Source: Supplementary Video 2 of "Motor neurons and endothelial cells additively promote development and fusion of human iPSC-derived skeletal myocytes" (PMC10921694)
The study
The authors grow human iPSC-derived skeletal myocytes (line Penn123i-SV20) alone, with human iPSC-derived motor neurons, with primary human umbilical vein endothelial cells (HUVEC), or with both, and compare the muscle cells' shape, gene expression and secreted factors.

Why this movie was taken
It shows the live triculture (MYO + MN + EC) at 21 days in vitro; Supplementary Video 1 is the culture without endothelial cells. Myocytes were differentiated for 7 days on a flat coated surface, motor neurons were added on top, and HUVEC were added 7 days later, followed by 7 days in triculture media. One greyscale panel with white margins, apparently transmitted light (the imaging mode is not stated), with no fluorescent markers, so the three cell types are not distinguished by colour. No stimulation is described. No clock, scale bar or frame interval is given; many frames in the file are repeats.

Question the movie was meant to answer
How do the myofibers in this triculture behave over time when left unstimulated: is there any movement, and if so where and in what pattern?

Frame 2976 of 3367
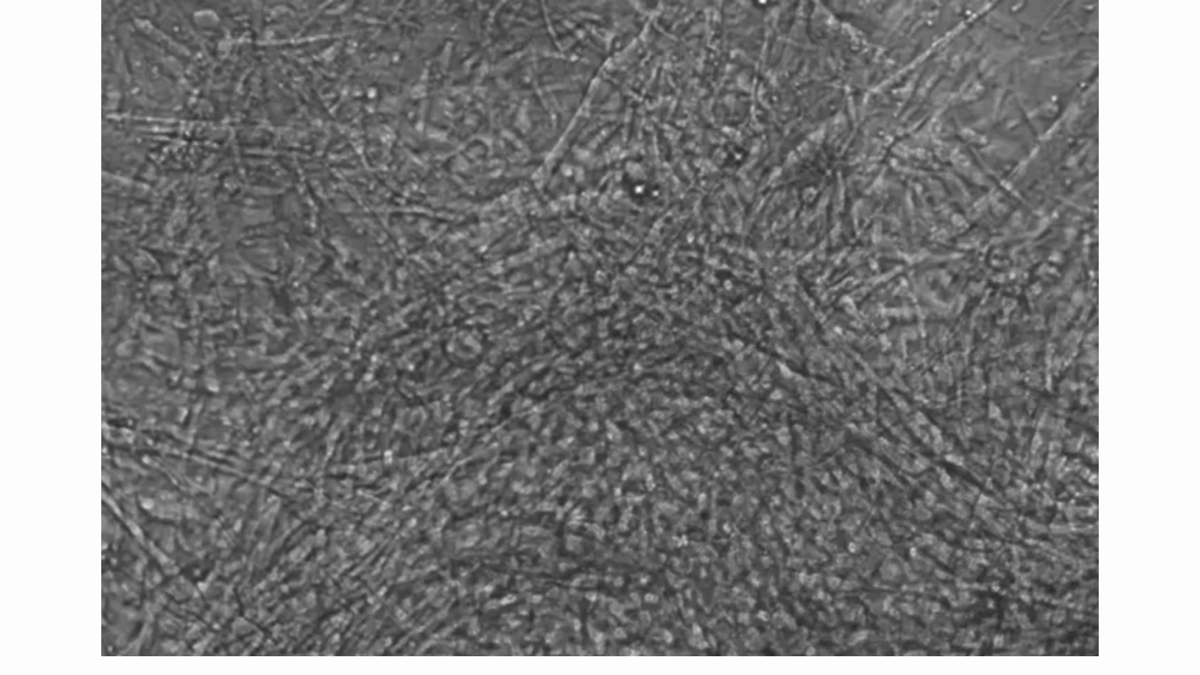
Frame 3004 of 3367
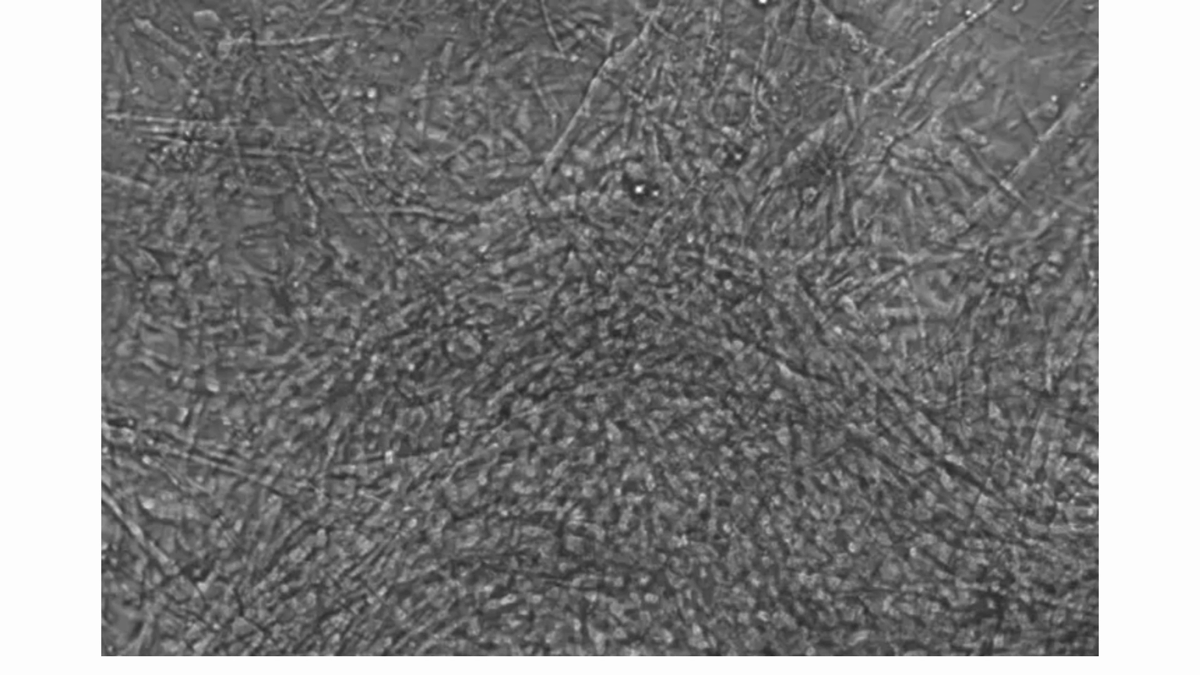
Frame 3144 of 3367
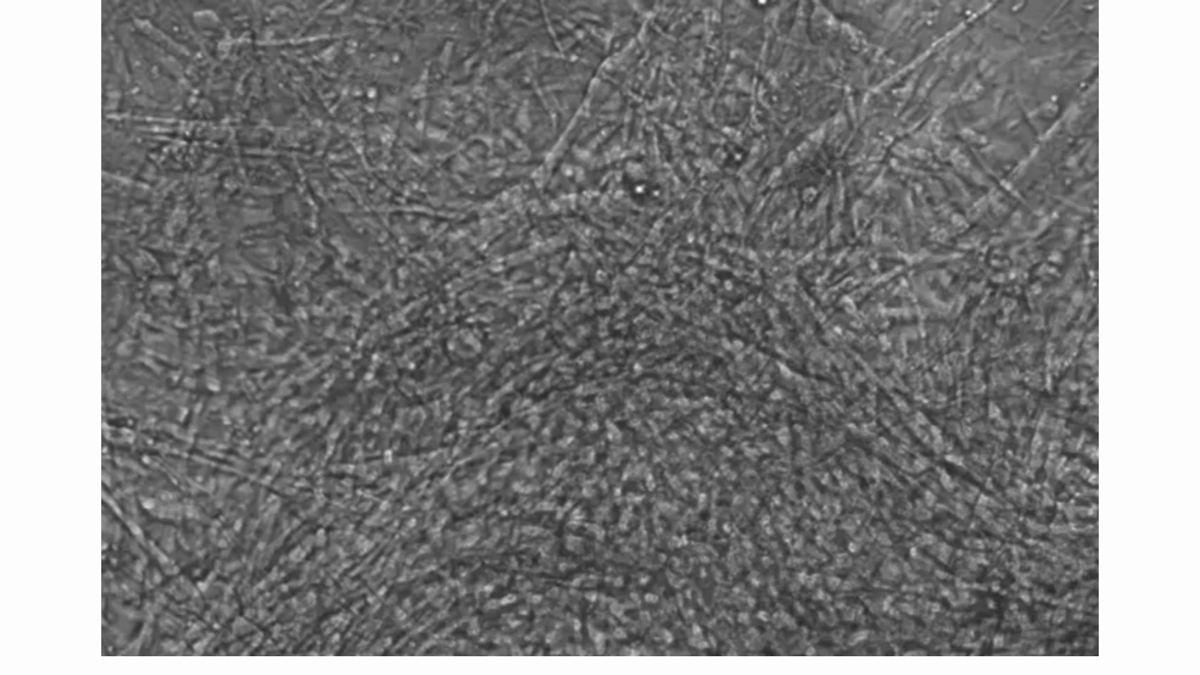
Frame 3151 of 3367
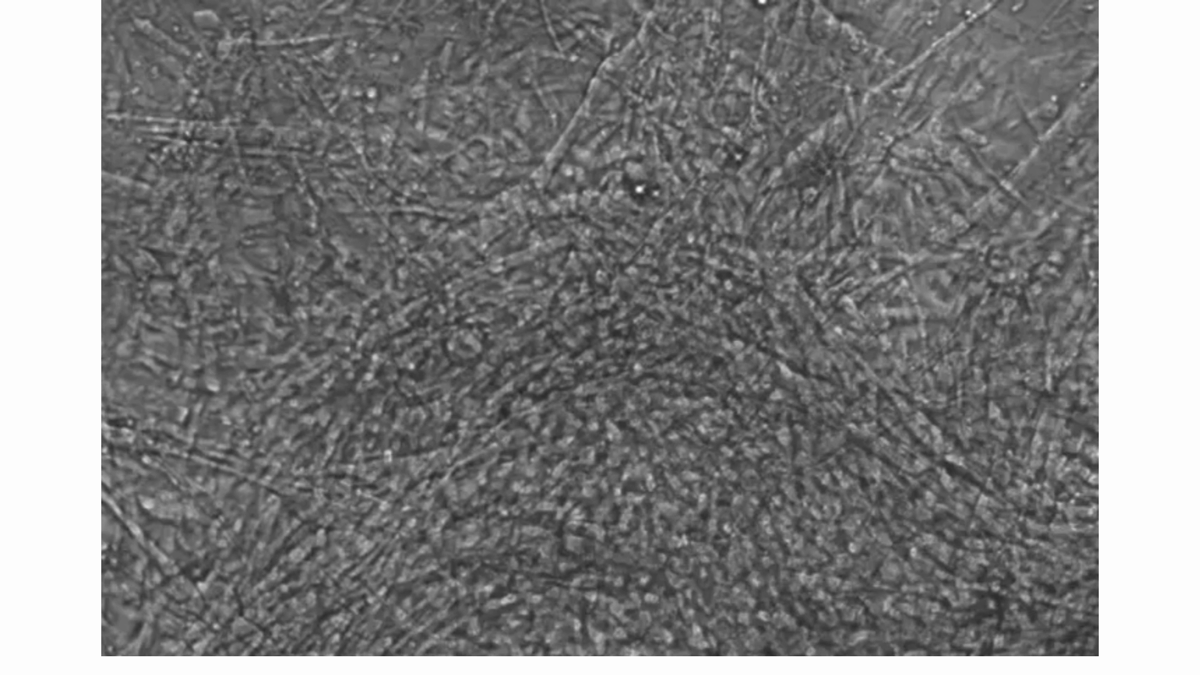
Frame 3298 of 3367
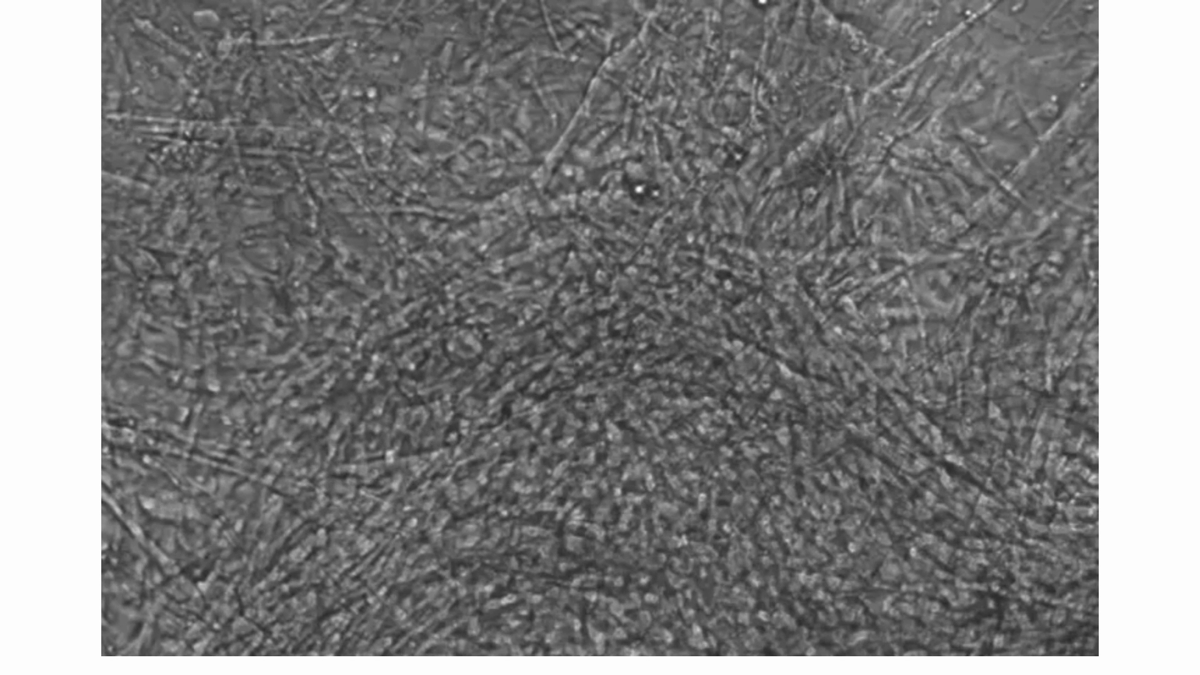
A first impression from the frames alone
One fiber shifts from long rests to overlapping contractions while the beating bundle keeps its pace. The notes record five onsets from 2881 to 3325 (2881, 3043, 3127, 3259, 3325), after only five in frames 1 to 1735. The last begins at about half relaxation, and the fiber is still short at frame 3361. The left-hand bundle's rhythm hardly changes, which argues against a culture-wide cause such as warming or medium change. Partial fusion of contractions from summed calcium is inferred. Rising motor neuron firing, membrane depolarisation or slow calcium clearance would all fit, and the movie ends before the outcome.

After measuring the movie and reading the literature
One muscle fiber's irregular twitches crowd together late
In one unstimulated human muscle, nerve and vessel-cell culture, one fiber twitches at very uneven intervals and its last few twitches come close enough to overlap while a neighboring bundle beats steadily, but the fiber was also fairly fast at the start, so this shows a slowly changing rate rather than a proven one-way switch.

What cannot be tested comes first: the movie has no voltage, calcium, blocker, clock or later frames, so what drives the fiber is unknown. The account below is of one fiber, 13 contractions, in one culture.

Three parts of the field move separately: a thick fiber at the sparser upper side, a bundle at lower left, and a patch between them. At all 13 events the fiber's two ends pull together while control regions hardly move, so these are real contractions.

The reader's ten onsets are accurate, and the bundle holds a 43-frame beat throughout. Overlap is also real but narrow: 1 of 12 intervals ends with the fiber only 64% relaxed, two more at 82-83%.

The shift 'from long rests' is not supported as stated. Three onsets at 2288-2629 were left out, and the opening intervals (174, 162) match the pace found there. The rate went fast, slow, fast, fastest. Still, the order is not random: the three shortest intervals are the last three, and the shortening trend survives a permutation test that lets the start point vary (p 0.005). A plain clustering scan is weaker (p 0.10-0.43). A slowly varying rate fits both facts; a one-way switch needs a longer recording.

The third patch speeds up too, from about 93 to 69 frames per cycle, in two regions. It does so mainly while the fiber is slowing, so one shared cause is unlikely, though not excluded.

Adding isolated twitches at the measured onsets nearly reproduces the late peaks, so mechanical summation is enough for most of the effect. Results against this reading: the model is slightly low at 13 of 13 peaks; the relation between interval and depth is not significant at the upper end alone and at the lower end is largely explained by time; and 3 of 3 completed late twitches last longer at a fixed level (58-59 frames) than all 9 earlier ones (35-53). Slower relaxation may therefore contribute. Summed calcium remains an inference.

'Still short at 3361' is true, but the picture, bundle included, is frozen from about 3337 to 3355, and the fiber is relaxing by 3367.

Supplementary Video 1 offers no comparable fiber, so repetition is untested. The paper reports spontaneous twitching only, and Figs. 2, 3, 5, 6 and 7 plot no contractions. The nearest paper opened, PMC7599749, already describes spontaneous and sometimes arrhythmic contractions of human myotubes with neurons. What is left as new is one fiber's detailed timing, of modest interest.

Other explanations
1. One-way change of state in this fiber. For: 3 of 3 shortest intervals are the last three; permutation p 0.005. Against: the same pace at 146-483 and again from 2288 means the rate had already slowed and recovered once; the movie ends. About 20%.

2. Slower relaxation or calcium clearance adding to the overlap. For: 3 of 3 completed late twitches are longer than all 9 earlier ones, and the linear model slightly under-predicts. Against: the difference is a few frames at 6-frame sampling, the baseline is raised, and slower relaxation alone would not advance onsets. About 10% as the main cause; it may act alongside the best reading.

3. Culture-wide drift. For: the third patch's period falls about 26%, and one displacement mode drifts slowly. Against: bundle flat; the patch sped up mostly before frame 1735, while the fiber was slowing. About 5%. This partly meets the reader's refutation test (bundle or patch accelerating): the patch accelerates, but mostly not at the same time. A steady bundle does not by itself exclude shared causes.

4. Pulling by the bundle. Against: onset phase is scattered (R 0.07, 13 events) and the ends converge.

5. Compression or repeats. Against: onsets are not on the 50- or 150-frame grid. It does affect the final plateau.

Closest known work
All opened as passages around search words, not read whole.

Nearest: PMC7599749. Human myotubes with rat spinal cord explants; spontaneous contractions of individual myotubes, later unified, stopped by bungarotoxin and raised by glutamate; 'arrhythmic contractions' in poorer cultures. Same: spontaneous, sometimes irregular twitching with neurons. Left as new: an interval-by-interval record of one fiber with late overlap beside a steady bundle, in a culture that also has endothelial cells.

PMC5095645: spontaneous bursts in rat myotubes, some without neurons; hyperpolarization lowers the rate of subthreshold potentials. Shows that irregular activity need not be nerve-driven. Electrical, rat.

PMC6190753: isolated, then linked spiking in aneural mouse myotubes over weeks.

PMC5760720: human stem-cell muscle with spontaneous contractions, tetanus and a positive force-frequency relation under electrical stimulation.

PMC4672046: spontaneous repetitive firing in human stem-cell myotubes, action potentials of variable length.

PMC10427763: tetanus-like twitching in trained myotubes.

PMC4273590: patient fibrillation frequency called 'an inherently random process'.

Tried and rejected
Phase-locking to the bundle: early intervals look like multiples of 43 frames, but onset phase is scattered (R 0.07). A held final contraction: confounded by a file stall. Keyframe artefact. A first linear-summation run had a wrong baseline and was redone. My earlier statement that late twitch widths simply overlap early ones was wrong: at a fixed level 3 of 3 completed late events are longer. Failed runs: memory and white margin.

